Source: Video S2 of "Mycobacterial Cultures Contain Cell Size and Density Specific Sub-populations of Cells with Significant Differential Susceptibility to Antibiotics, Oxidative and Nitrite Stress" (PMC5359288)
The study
The authors examine how cells of different length arise in mid-log phase cultures of Mycobacterium smegmatis and M. tuberculosis, and test how such cells respond to antibiotic, oxidative and nitrite stress.

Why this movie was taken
To follow an individual cell and its descendants through a temporary antibiotic exposure. M. smegmatis mc2 155 from a mid-log culture grows on a 7H9 agarose pad at 37°C, imaged by DIC (no fluorescence), nominally every 10 min. Medium is exchanged through a well cut in the pad. The square at the bottom shows what is present: green is Middlebrook 7H9 medium, red is 12.5 µg/ml rifampicin, given for 50 min (clock 3:10 to 4:00) and then replaced with medium. Small coloured dots are tracking marks added by the authors, not markers of protein; the starting cell is blue, and daughters are given different colours. Clock in h:min, running 00:00 to 14:14. Scale bar 2 µm.

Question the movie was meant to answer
After a brief rifampicin exposure, do sister cells grow and divide, when does each do so, and how do their sizes compare?

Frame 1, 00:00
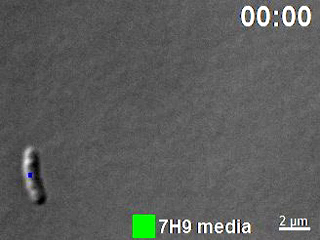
A single Mycobacterium smegmatis cell sits alone on nutrient agarose, drug-free, and will found the lineage followed here. It is a slightly bent rod about 4 µm long, and no clear constriction or septum shows, so it is probably partway through its cycle; DIC reports only outline and refractile relief, so a young septum or the chromosomes could go unseen.

From other work, mycobacteria add new wall (peptidoglycan, arabinogalactan and mycolic acids) near the poles rather than along the sides. The old pole usually grows faster at first, and the FtsZ-guided septum can lie off-centre, so sisters may differ in size and growth from birth. Septation is followed by an abrupt V-shaped snap as the daughters separate. Doubling takes roughly three hours in rich medium at 37°C.

Rifampicin binds the RNA polymerase β subunit and blocks RNA chains after a few nucleotides. Growth should then fade as short-lived mRNAs and the proteins they encode run down, and return once the drug washes out and transcription resumes. The 50-minute pulse therefore asks whether sisters sharing a genome and a history stall and recover alike. This frame gives the starting length; growth itself, and which pole is the old one, cannot yet be judged.

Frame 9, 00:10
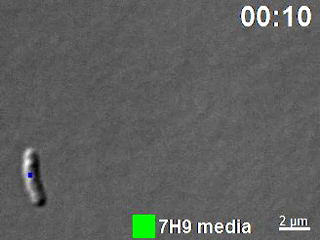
The founder cell has not measurably lengthened in these first 10 minutes. Both poles have shifted together by about 0.1 µm, which is movement of the whole cell or the pad rather than growth from one tip, and the rod keeps its length, bend and smooth outline with no constriction.

This doesn't mean the cell is idle. At a three-hour doubling, a 4 µm rod would add only about 0.15 µm in 10 minutes, split between its poles, which is close to the limit of what this DIC image can resolve. New wall may therefore be going in unseen. Alternatively, the cell may be pausing briefly as it adjusts from shaken culture to the pad; several more frames would be needed to tell these apart. No drug is present yet, so any slowness here belongs to the untreated baseline.

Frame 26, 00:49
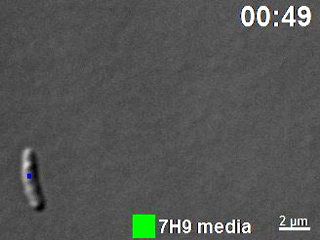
The founder cell is now clearly growing. It has lengthened by about 0.3 µm in 39 minutes, from about 3.9 to 4.2 µm, with only a hint of this at 00:19 and most by 00:49. That rules out a lasting stall on the pad, and makes it likely that wall was already going in unseen earlier.

The gain is about 7–8%, whereas a three-hour doubling would give about 16%, so the cell is probably still adjusting to the pad, although blurred tips make the rate uncertain.

The pole nearer the medium label has moved outward while the opposite tip has stayed almost in place. Unequal polar growth would do this, with one pole inserting more peptidoglycan and mycolate layers. But the cell shifted bodily before, and growth at both tips plus a small slide would look the same, so the old pole remains unidentified. No constriction shows, so the cell is elongating without visible division.

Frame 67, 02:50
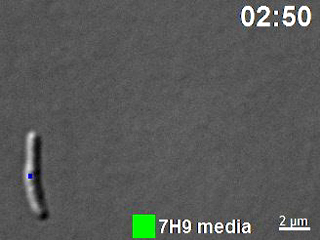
The founder cell has moved into sustained elongation, lengthening from about 4.2 to 5.9 µm in two hours, roughly 1.5 times its starting length. Growth runs at about 0.8 µm per hour with no stall, faster than in the first 49 minutes. That supports an early period of adjustment to the pad, although the implied doubling time, about four hours, is still slow for this species.

Both poles have moved outward, and the one farther from the medium label has travelled about twice as far (1.1 against 0.6 µm). This weakens the earlier hint that the pole nearer the label was the faster one. The farther pole is now the better candidate for the old, faster-growing end, but a small slide of the cell could still skew the comparison.

No constriction or V-snap is visible, so any septum or replicated chromosomes remain hidden. With rifampicin due in 20 minutes, the drug will probably reach a long, still undivided mother rather than separated sisters.

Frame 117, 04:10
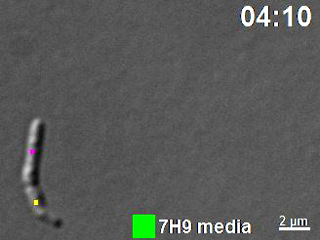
The mother has divided during the rifampicin pulse, so the drug did not stop a division already close to completion. It was still undivided at 03:40; by 03:50, 40 minutes into the pulse, two tracked daughters meet at a sharp bend, consistent with V-snapping, although the snap itself falls between observations. In other work the snap of this species takes only about 10 ms (PMC4999543). The mother also kept elongating, from about 5.9 to 6.8 µm by 03:40, with no visible stall. Existing mRNAs, wall enzymes and an already built septum probably carried it through, and slow drug entry through pad and envelope may have added a lag. The last step may need little new transcription, because wall hydrolysis and tension can break the junction.

The sisters are born unequal, roughly 4.2 and 3.0-3.3 µm at 03:50, so the septum was off-centre. The longer one inherits the suspected old pole of the mother, but both poles advanced similarly this time, leaving that identity weakly supported. The shorter sister is also bent and low in contrast, partly an orientation effect in DIC, so its length is less certain. As medium returns by 04:10, the longer sister slides about 0.2 µm along its axis but gains 0.1 µm at most; delayed inhibition remains possible.

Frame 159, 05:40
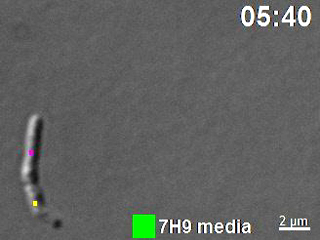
Growth has slowed sharply in both sisters, although medium replaced rifampicin 100 minutes ago. At the mother's earlier pace, the pair would have added roughly 1.2 µm in these 90 minutes, yet the end-to-end gain is only about 0.3 µm. Nearly all of it comes from slow outward creep of the longer sister's outer pole, while the shorter sister's far end barely moves. This supports the delayed inhibition considered earlier: transcripts and proteins for wall synthesis probably ran down after the cells had finished dividing. Residual drug in the pad, or tightly bound to RNA polymerase, could prolong the arrest.

New poles in mycobacteria often start growing late, but that alone wouldn't explain such slow old poles. Neither sister lyses or divides, though an intact outline doesn't prove viability. The shorter sister's distal half is fainter, so tilt, defocus or lost cell density may be hiding its true length, and a sister difference in growth remains tentative.

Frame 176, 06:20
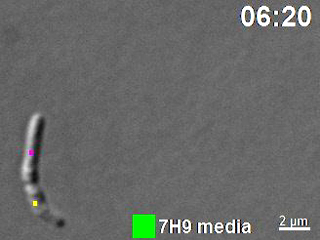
The shorter sister may be starting to grow again, 140 minutes after rifampicin washout. Its outer pole, almost still during the previous interval, has advanced about 0.2 µm along the cell's axis, nearly all of it after 06:00, while the junction between the sisters stays put. The longer sister's outer pole moved mainly sideways, so that cell has bent slightly and lengthened by 0.1 µm at most. This weakens the earlier hint that the longer sister was the more active one.

If the advance is real growth, RNA polymerase has probably shed enough drug for transcription to resupply wall-building proteins at the pole. However, the shorter sister's distal half is also more distinct, joining the mid-body to the tip. A tilted cell settling flat against the pad would likewise carry its tip outward without adding wall. The clearer link favours defocus or tilt over lost cell content as the reason for the earlier faintness. Neither sister divides, and growth remains well below the mother's pace.

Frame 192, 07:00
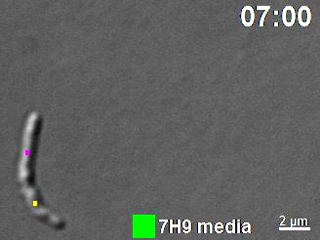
Both sisters remain in very slow growth three hours after rifampicin washout, with no sustained restart yet. The shorter sister's outer pole moves by only about 0.1 µm in 40 minutes, so the advance noted at 06:20 has not continued at that pace. Its distal half has meanwhile become a clear, shaded rod reaching the tip. This favours a tilted cell settling onto the pad over a burst of polar wall synthesis.

The longer sister shifts sideways almost as a whole by about 0.2 µm, lengthening by perhaps 0.1–0.2 µm. Slow elongation of the paired cells against the pad could push it aside, but so could relaxation at their junction. The mother's pace would have added about 0.5 µm to the pair. Transcription may therefore be only partly restored, or wall-building proteins are still being replenished.

The shorter sister's distal half looks unevenly shaded, but no constriction or new separation is established. Neither cell visibly lyses.

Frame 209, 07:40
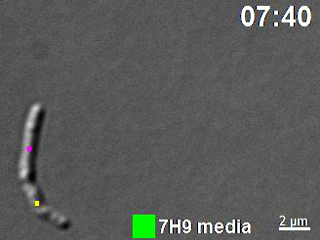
Both sisters have now resumed clear elongation. The longer one restarted within the first 20 minutes of this interval, so 3 h to 3 h 20 min after rifampicin washout. Its outer pole advances along its axis by about 0.6 µm, in similar steps over each 20 minutes, so this is not the sideways drift seen before. The junction shifts about 0.15 µm the same way, leaving a net gain near 0.4 µm.

The shorter sister's outer pole extends about 0.3 µm the opposite way, and its inner end follows the junction. It has therefore probably gained 0.3–0.5 µm and may be pushing its sister along, though its low contrast makes this less certain.

Together they add roughly 0.8 µm, against 0.5 µm at the mother's pace, but two cells share it. Per unit length, growth is perhaps approaching the mother's rate. RNA polymerase has probably been free of drug long enough to rebuild wall-synthesis proteins at the poles. The sisters restart within the same window, with no clear leader and no visible division.

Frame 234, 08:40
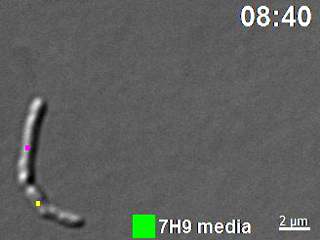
Both sisters keep elongating steadily, which confirms that growth has restarted. The longer sister's outer pole advances about 0.4 µm in the hour and its inner end moves 0.1–0.2 µm the opposite way, so it has gained roughly 0.5 µm. The shorter sister's outer pole moves further, about 0.9 µm in even steps, but part of this is a swing of its distal half and displacement by the junction. Its own gain is probably 0.5–0.7 µm, proportionally at least equal to its sister's.

Together they add about 1.1 µm, perhaps three-quarters of the mother's rate per unit length, so transcription and wall-building supply appear substantially recovered. The shift at the junction, reversing its previous movement, suggests the sisters push on each other as they grow.

The shorter sister stays kinked at mid-body. A hidden septum is possible there, but this bend has long been present, and neither cell visibly divides.

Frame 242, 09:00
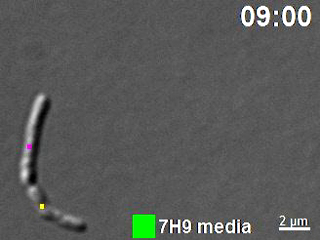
The longer sister now grows at close to the mother's untreated pace, suggesting that transcription has recovered enough to supply its wall-building machinery at nearly the normal rate. Its outer pole advances about 0.3-0.4 µm in 20 minutes while its inner end shifts about 0.1 µm, mainly sideways. Allowing for this slide and slightly more bend, it has gained about 0.3 µm, to near 6 µm. Nearly all of the advance is at the outer pole. That pole is the older of this cell's two, because its inner pole was made at the division by 03:50, so the pattern fits the old-pole preference known in mycobacteria (PMC10928101), though cell movement still limits how well wall growth can be located.

The shorter sister gains perhaps 0.1 µm. Its distal half moves about 0.3 µm, but mainly sideways, so it is probably being pushed or pivoting. This tips the balance toward faster growth in the longer sister, but one interval is too short to establish a lasting difference. The longer cell is still below the mother's last measured undivided length of 6.8 µm, and neither sister shows a convincing constriction.

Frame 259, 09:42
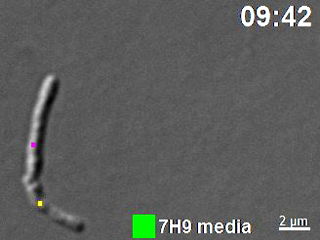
The longer sister has pulled clearly ahead, so the previous interval's tentative difference now looks lasting. Its outer pole advances about 1.3 µm in 42 minutes, moving outward throughout, while its inner end slides toward the sister and then back. The cell has gained roughly 1.0-1.3 µm, to about 7 µm, at least the mother's pace, so wall supply is probably fully restored. Growth shows mainly at the outer pole, the older of its two, as expected while the pole made by the last division is still maturing.

The shorter sister's far tip barely moves, and it gains at most 0.1-0.2 µm. It may have recovered less fully, or be nearing division behind the kink, where its two halves look poorly joined, though low contrast there prevents a call.

The longer sister has reached or passed the mother's last undivided length without a clear constriction. Rifampicin may have delayed its chromosome or septum cycle more than elongation, or a septum may already be present but invisible in DIC.

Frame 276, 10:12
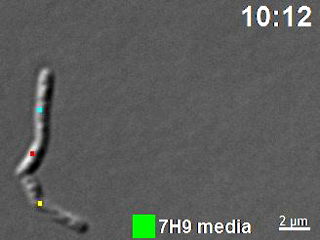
The longer sister has divided, completing the first cell cycle since rifampicin about 6 h 10 min after washout. It lengthens by another 0.3-0.4 µm, mostly at its outer pole, and is still a smooth, gently curved rod at 10:02. By 10:12 it bends sharply and carries two tracked daughters, as expected from a V-snap within those 10 minutes: wall holding the junction probably tore as hydrolases and tension acted on it. The septum must therefore have been built earlier, probably already present at 09:42, which favours the hidden-septum explanation over a septum not yet made.

The daughters are unequal, roughly 4.6 µm on the outer side and 2.6 µm next to the sister, and the longer again takes the older pole. The cell divided near 7.3 µm. Its own mother was 6.8 µm when last seen whole, but her two newborn daughters together measured about 7.2 µm or slightly more. The two divisions therefore happened at similar size, and give no clear sign that division was held back more than growth.

The swing also opens the gap to the shorter sister, exposing its inner end. That cell is now about 5.5 µm, kinked more sharply but still tracked as one, so the sisters now divide out of step.

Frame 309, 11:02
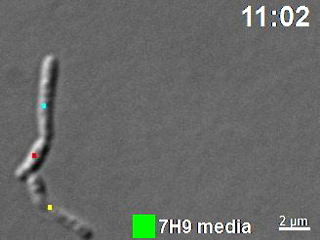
The outer daughter keeps growing after its birth, from about 4.6 to 5.3 µm, so division did not interrupt recovery for long. Its outer pole barely advances until 10:43, then moves roughly 0.7 µm in 19 minutes. The junction meanwhile folds toward the sister and later shifts outward, so the cell's length rises more evenly than its outer pole moves. The apparent pause at that older pole is therefore probably mostly repositioning.

The inner daughter gains perhaps 0.2-0.4 µm, though the blurred junction limits that estimate. In other work, a newborn cell's new pole lags before growing (PMC5871693), which could favour the outer daughter, as could its greater starting length.

The shorter sister gains perhaps 0.2-0.3 µm, and both its ends shift sideways by about 0.3-0.4 µm, probably by pushing or relaxation. Its halves look more distinct across the faint kink, which keeps a hidden septum plausible. It is still tracked as one cell, so division is not established, and neither is failed recovery.

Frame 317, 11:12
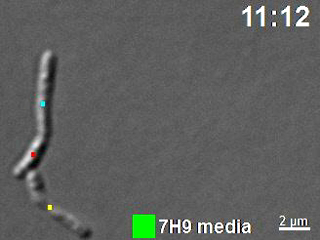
The outer daughter probably continues to elongate, but over only 10 minutes the gain is close to the limit of measurement. Its outer pole advances about 0.3 µm, while its junction with the inner daughter and both ends of the shorter sister shift the same way by roughly 0.1-0.15 µm. About half the advance is therefore shared movement, from the cells sliding or the pad drifting, leaving a true gain near 0.15 µm. That is compatible with growth near the mother's untreated pace and with wall being added mainly at the older, outer pole.

The inner daughter may gain about 0.1 µm, so it is probably not arrested, though one blurred step cannot show whether it lags.

The shorter sister moves with its neighbours without measurable lengthening. It stays kinked and tracked as one cell, so a hidden septum and incomplete recovery both remain possible more than seven hours after rifampicin washout.

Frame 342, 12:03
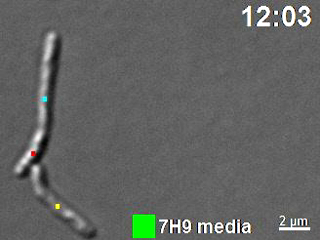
The outer daughter's growth has fully restarted, with wall synthesis concentrated toward its outer pole. That pole advances about 1.2 µm in 51 minutes, more than half of it after 11:43, while the lower cells shift much less. Allowing for some movement of the junction, the daughter gains roughly 0.9-1.1 µm, to about 6.3 µm. Relative to its length, it grows at least as fast as the untreated mother, so rifampicin no longer measurably limits it. The inner daughter gains 0.2 µm at most, consistent with slow growth after inheriting a younger, shorter body, though its boundary is blurred.

The shorter sister also lengthens, probably by 0.3-0.4 µm. Its inner end moves up against the inner daughter, mostly after 11:43, while its far pole edges outward. Its body now looks continuous through a smoother bend, so tilt or defocus probably exaggerated the earlier separation of its halves. This weakens the case for a septum at the kink without excluding one. No cell visibly divides.

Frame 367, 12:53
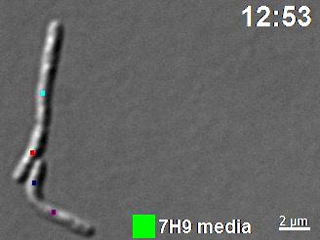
The shorter sister has divided about 8 h 50 min after rifampicin washout, so the arrest was reversible in both branches. It was still elongating at 12:43, near 6.7 µm. By 12:53 it bends sharply at the old kink and carries two tracked daughters, consistent with V-snapping, although the bend is smooth and no gap is resolved. Its far tip retreats as the distal half swings, which is folding rather than shrinkage. Division here shows that the 12:03 note discounted a septum near the kink too readily. The daughters look unequal, roughly 3 µm beside the inner daughter and 4 µm distally.

This division follows the longer sister's by about 2 h 40 min and occurs at a somewhat smaller size than its 7.3 µm. The shorter sister's smaller birth size and slower regrowth probably contributed to the lag.

The inner daughter now lengthens by perhaps 0.5-0.6 µm, so its slow start was a delay, not arrest. The outer daughter gains about 0.4 µm, to 6.7 µm, without visible division.

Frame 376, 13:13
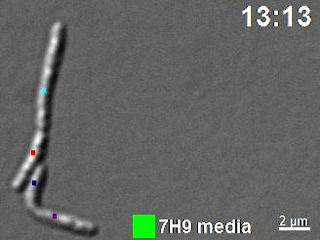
The two pairs of siblings keep growing, and the newest division looks more secure. The shorter sister's daughters now meet close to a right angle, because the distal one has swung by about another 7-10° while its tip moves little. Wall still joining them probably acts as a hinge as hydrolases and turgor open it further. The proximal daughter gains 0.2 µm at most and the distal one no measurable length; new poles may be maturing, but 20 minutes is too short to call a pause.

The outer daughter gains about 0.2-0.3 µm, reaching roughly 7 µm, and the inner daughter about 0.2 µm, both compatible with the untreated pace. This time the outer daughter's older pole shifts slightly back, while the junction and the cells beyond it move about 0.4 µm the other way. The growing rods therefore probably push the chain along, although sliding prevents locating the wall growth. The outer daughter nears the 7.3 µm at which its mother divided, without a convincing constriction.

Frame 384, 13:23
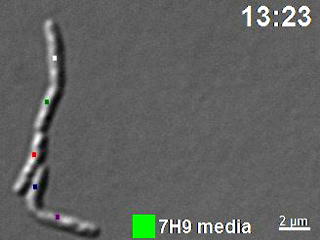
The outer daughter has divided about 3 h 10 min after its own birth, so this branch has completed a full cycle at near the species' normal pace. Its mother needed over six hours, which suggests the rifampicin delay was mostly confined to the generation that carried the arrest. A smooth rod at 13:13, the cell now bends by about 30° and carries two tracked daughters, as in a V-snap. The septum was therefore probably already present by 13:13 but hidden in DIC, and without a resolved gap the daughters may still share some wall.

The division length is about 7.1-7.4 µm, close to its mother's 7.3 µm. The daughters are again unequal, roughly 4.3 and 3.1 µm, with the longer one taking the older pole.

The inner daughter, born at the same time but smaller, remains undivided near 4.2 µm, so these siblings are now out of step too. The shorter sister's daughters shift slightly, with little measurable growth.

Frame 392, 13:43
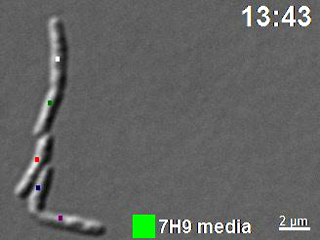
The lineage keeps growing without a new division, and older junctions are loosening as the rods lengthen. The outer daughter's two new cells add about 0.4 µm together in 20 minutes, to roughly 7.6 µm, near the untreated pace, so division caused no measurable pause. Their outer pole advances beyond the roughly 0.2 µm sideways drift shared by the whole chain, while the other end pushes toward the inner daughter. Their own junction remains a smooth 25-30° bend without a gap, so some shared wall may persist.

That push probably made the end contact buckle: the inner daughter's adjoining end has slipped sideways, so the two no longer lie in line and a clear cleft separates their tips. These cells have therefore lost most of any wall link remaining from 10:12. The inner daughter gains only about 0.1 µm and stays undivided.

The shorter sister's daughters now meet at a sharper corner with a faint notch, which strengthens the case for separation. The distal one may gain 0.1-0.2 µm, close to measurement error.

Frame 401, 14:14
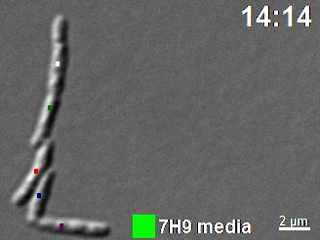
At least four of the five descendants are visibly growing at the end of the movie, ten hours after rifampicin washout, so both sisters' branches have recovered wall synthesis. The outermost pair gains about 0.5-0.7 µm in 31 minutes, to roughly 8.4 µm, shared between its two cells. Its outermost, oldest pole advances little while the pair's other end moves about 0.6 µm toward the inner daughter, so the lengthening rods push the chain along, and pole position alone cannot show where wall was added.

The inner daughter is displaced by that push and stays undivided at about 4.4 µm; its own gain, 0 to 0.3 µm, is within error. The shorter sister's daughters each add perhaps 0.2-0.3 µm, so their earlier slow growth was probably a pause. They fold more tightly at their junction, supporting separation.

The outermost cell now shows a shallow notch about 1.7 µm from its tip. It could be a surface undulation or an early division site, but the cell is only about 50 minutes old and tracked as one. Both sisters thus recovered, but divided at different times and lengths.

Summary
*M. smegmatis* elongates by adding wall near its poles, then divides by a septum that stays hidden in DIC until the daughters snap into a V. The founder grew from about 3.9 to 6.8 µm and divided between 03:40 and 03:50, about 40 minutes into the rifampicin pulse, so machinery already made probably carried it through. Growth then nearly stopped in both daughters, well after washout at 04:00. Rifampicin blocks new RNA chains, so mRNAs and wall-building proteins probably ran down with a lag, and lingering drug may have prolonged the arrest. The longer sister restarted between 07:00 and 07:20, both were clearly elongating by 07:40, and the longer pulled ahead by 09:42. It divided by 10:12 and the shorter sister by 12:53. The longer sister's outer daughter divided again by 13:23, about 3 h 10 min after its birth, near the normal pace. The lineage ended as five cells at 14:14, at least four visibly growing, with the inner daughter still undivided. No cell visibly lysed.

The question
Both sisters survived, grew and divided. They restarted in the same window (07:00–07:40), but the longer divided at 10:12 and the shorter at 12:53, about 2 h 40 min apart. They were born unequal by 03:50 (the authors give 4.16 and 3.02 µm), and divided near 7.3 and 6.7 µm. Their daughters were also unequal, about 4.6 and 2.6 µm, then 4 and 3 µm.

The movie answers this clearly for the order of division and partly for growth and size, because tilt and low contrast obscured the shorter sister. With one lineage and no mock exchange, it cannot show that rifampicin caused the difference between sisters, nor that birth size determines recovery. In the paper's movie of short-cell divisions, Video S1, whose legend mentions no drug, sisters also divide out of step, so asynchrony alone need not reflect the drug.

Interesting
1. Three cells added roughly similar length before dividing: about 3.1 µm (longer sister), 3.5 µm (shorter) and 2.7 µm (outer daughter), despite cycles of roughly 6, 9 and 3 hours. Untreated *M. smegmatis* adds about 3.5 µm per cycle whatever its birth length (PMC5506092); here the rule may hold even through arrest. Confidence is low. Many lineages with a membrane dye and FtsZ or Wag31 reporter would test it.

2. The 50-minute pulse was followed by roughly three hours of poor growth that outlasted the drug. Delayed arrest is well supported; its cause is not. Under continuous rifampicin, cells that regrow first raise RNA polymerase β, about 1.5 h ahead of growth (PMC6181997), so the lag could include such a response. An RpoB reporter, fluorescent D-amino acids and a mock medium exchange could separate this from lingering drug or slow resupply of wall proteins.

3. The pole away from the 03:50 junction is necessarily the older one in each sister, and in all three later divisions the longer daughter inherited it. Old-pole inheritors are also born larger in other work (PMC5506092); here confidence is moderate. Pulse-chase wall labelling could test whether old-pole growth sets it, and whether the 14:14 notch becomes a septum.

